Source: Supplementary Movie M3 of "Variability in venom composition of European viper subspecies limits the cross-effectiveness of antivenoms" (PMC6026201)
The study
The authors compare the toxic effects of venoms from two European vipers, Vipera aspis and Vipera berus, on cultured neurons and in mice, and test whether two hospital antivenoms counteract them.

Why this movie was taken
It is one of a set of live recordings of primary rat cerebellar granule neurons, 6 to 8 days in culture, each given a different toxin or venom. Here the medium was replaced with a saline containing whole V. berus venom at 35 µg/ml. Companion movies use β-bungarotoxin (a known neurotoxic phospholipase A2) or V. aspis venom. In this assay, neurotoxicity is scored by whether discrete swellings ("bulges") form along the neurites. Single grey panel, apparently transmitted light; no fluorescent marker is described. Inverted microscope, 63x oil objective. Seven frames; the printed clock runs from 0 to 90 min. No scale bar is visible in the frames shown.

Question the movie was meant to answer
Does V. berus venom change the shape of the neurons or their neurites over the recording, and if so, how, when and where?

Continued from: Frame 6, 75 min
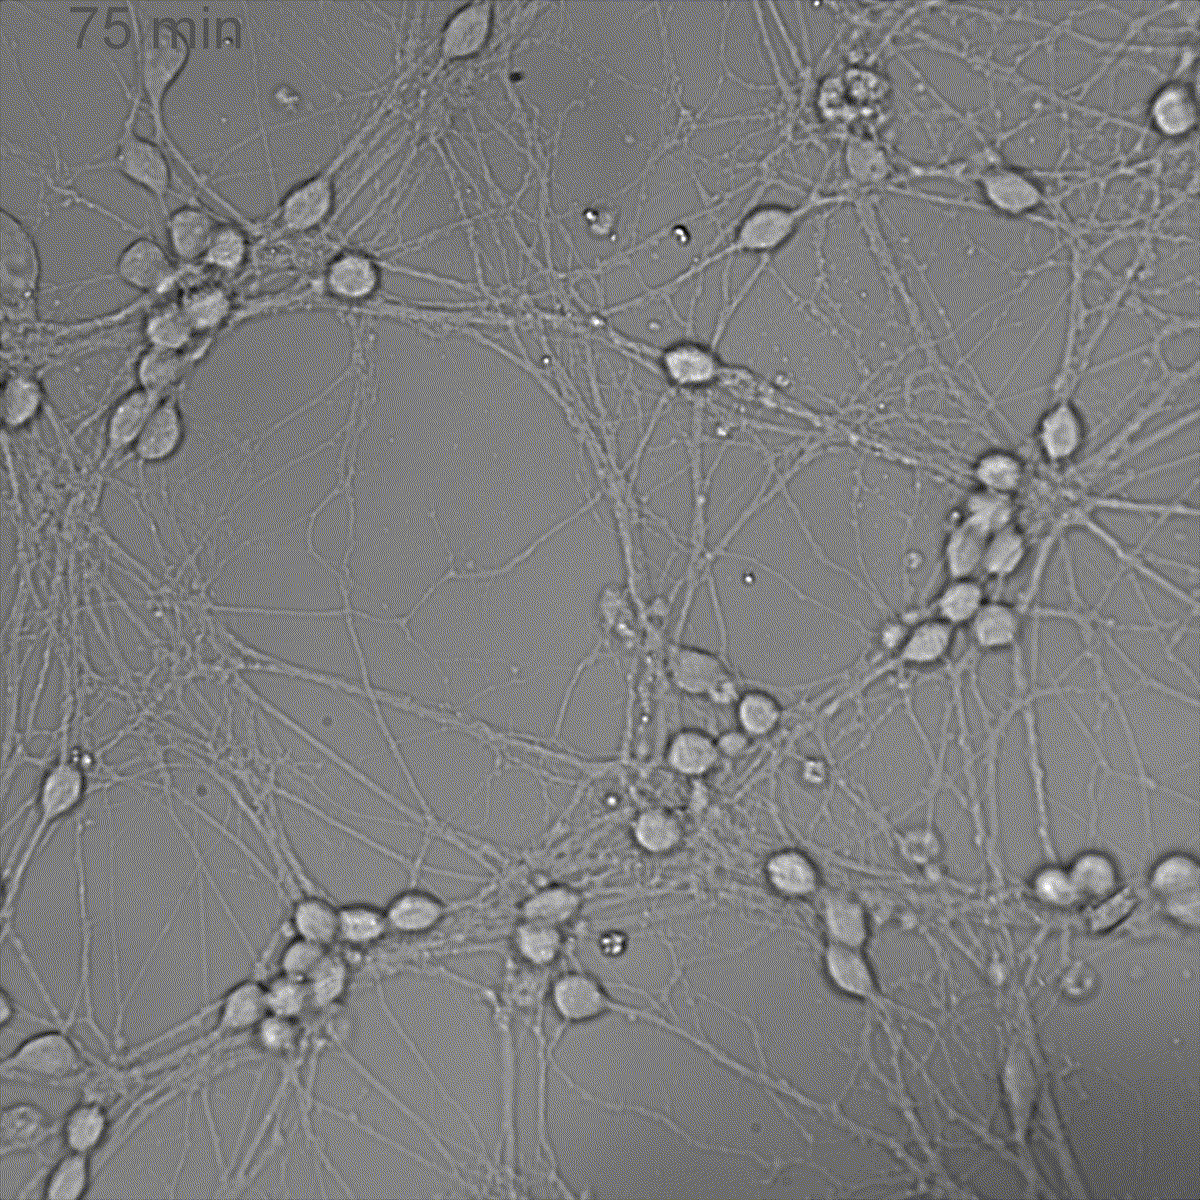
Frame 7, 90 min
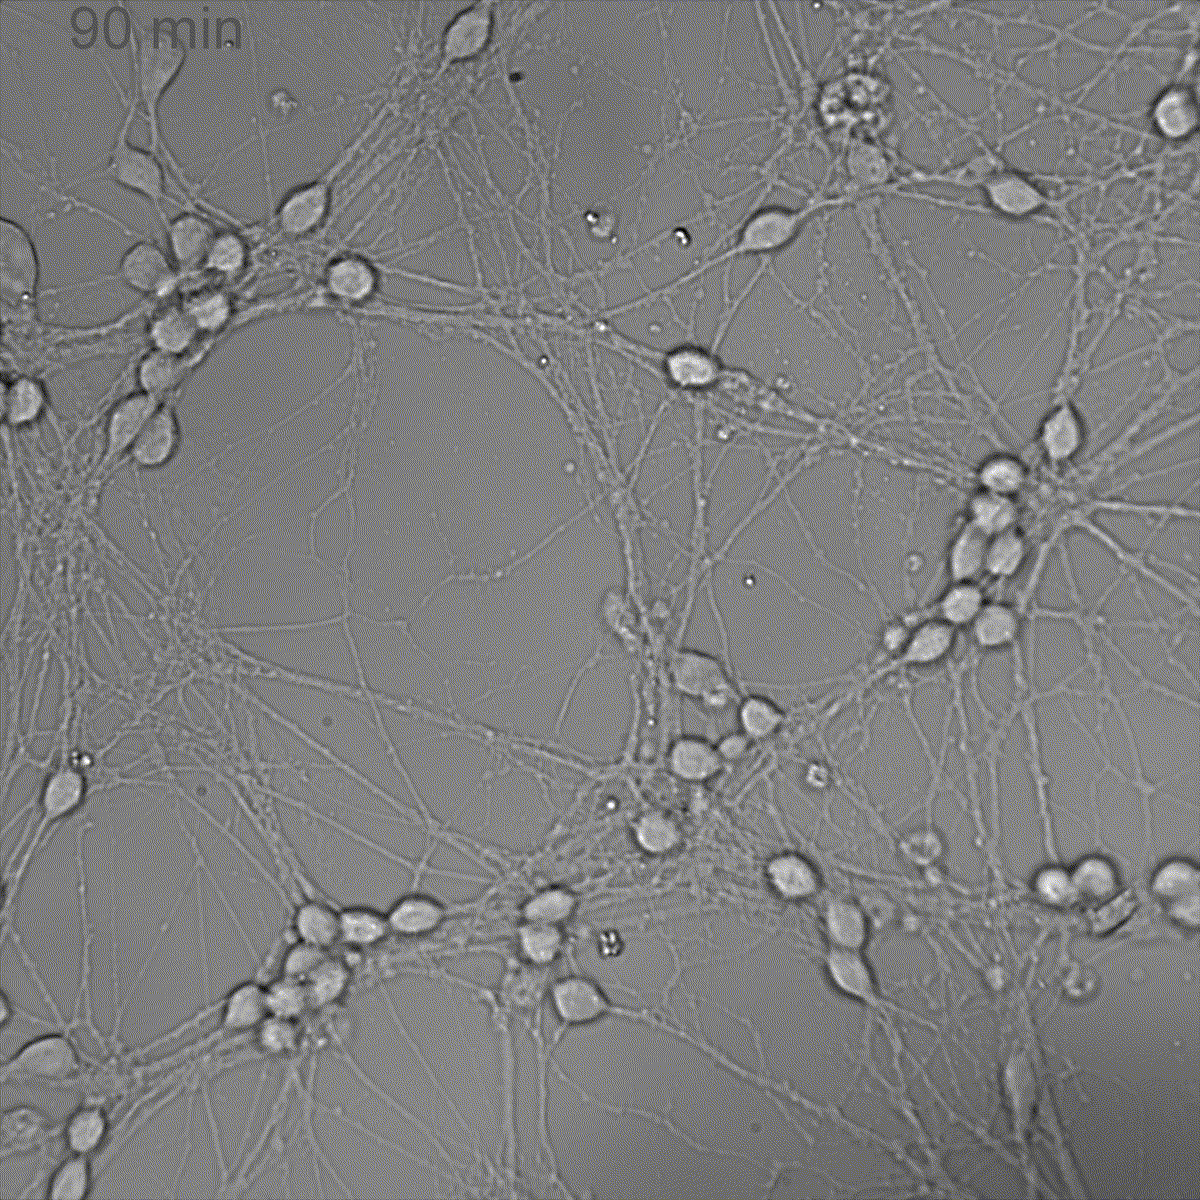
The neurons finish the recording without distributed bulging, but with more compact somata and one locally altered branch. The typical soma now covers about 27% less area than at the start; gaps in the right-hand chain are wider, yet cells remain anchored and intact. The long processes below them stay attached, and the small thickening on the cable to the central cluster has not developed into a series, so it was probably a varicosity, cargo or a focus effect.

In the largest open area, the branched neurite has changed since 75 minutes. Its left stretch has slackened, the thin link between its left branch points is fainter but still traceable, and a short row of small beads has appeared on the adjoining stretch. A finer strand below has lost its far end and now stops in a blunt tip. Local retraction or lost adhesion would explain all of this, and a late, weak venom effect cannot be excluded. Elsewhere only scattered extra dots appear. The granular dying cell and ring-like body persist without involving their neighbours.

Over 90 minutes at 35 µg/ml, this field therefore shows no widespread bulge-forming, lytic or detaching activity. Membrane retrieval and calcium control probably kept pace with any lipid hydrolysis, but transmitter release, later toxicity and effects in the animal remain untested here.

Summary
Cerebellar granule neurons keep thin, even neurites through an intact membrane, a microtubule core, substrate adhesion, low calcium, and matched exocytosis and membrane retrieval. Presynaptic toxins upset this balance and neurites bulge; with α-latrotoxin, for example, bulges form within minutes in these neurons and fill with calcium (PMC4876115). Lytic or proteolytic activity would instead rupture or detach cells.

At 0 min the network was largely intact, apart from a granular, probably dying cell and a few beaded stretches. From 15 to 75 min in venom, bundles stayed attached and neurites gained no rows of bulges, while some fine processes shifted their meeting points. Somata stayed intact but steadily contracted, covering about 7% less area at 15 min, 18% less at 60 min and 27% less at 90 min. Between 75 and 90 min the branched neurite in the largest open area slackened, one thin link became fainter though still traceable, a short row of small beads appeared beside it, and a finer strand lost its far end.

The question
*V. berus* venom caused no widespread bulging, cell lysis or detachment in this field over 90 min. Compact bright spots on neurites stayed level to 75 min and rose only slightly, by about 13% of the starting count, at 90 min. In the companion recordings they rose nearly threefold with β-bungarotoxin and about 3.5-fold with *V. aspis* venom within 60 min, so the assay detects bulging in this kind of culture.

The clearest shape change, the contraction of somata, is not specific to this venom: it reaches a similar extent in the companion recordings, including one with other *V. aspis* fractions in which neurites stay smooth. The late change on one branch cannot be assigned to venom or to chance from one field. *V. berus* venoms also vary: the Balkan subspecies is intrinsically neurotoxic (PMC6409582). The movie does not measure transmitter release or later toxicity.

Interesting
1. The branched neurite slackens, thins and beads locally between 75 and 90 min. This could be lost adhesion, normal retraction or the start of a weak late toxic effect. Confidence in the change is high, in its cause low. Recording for several hours with a membrane dye and a calcium reporter, in venom and in saline alone, would separate these.

2. The somata contract in nearly every cell, at a similar pace with and without neurite bulging. Water loss in the saline, evaporation or rounding up on the substrate could explain it, and focus may contribute. Confidence in the smaller footprint is high, in volume loss low. Volume from z-stacks of calcein-loaded cells, with saline-only and osmolarity controls, would test it.

3. The granular cell is among the most static structures in the field: its vesicles keep their arrangement for 90 min while living somata contract. It is probably a dead remnant held by the mesh rather than a cell dying from venom. Confidence is moderate. Annexin V, a caspase reporter and propidium iodide would show its state.

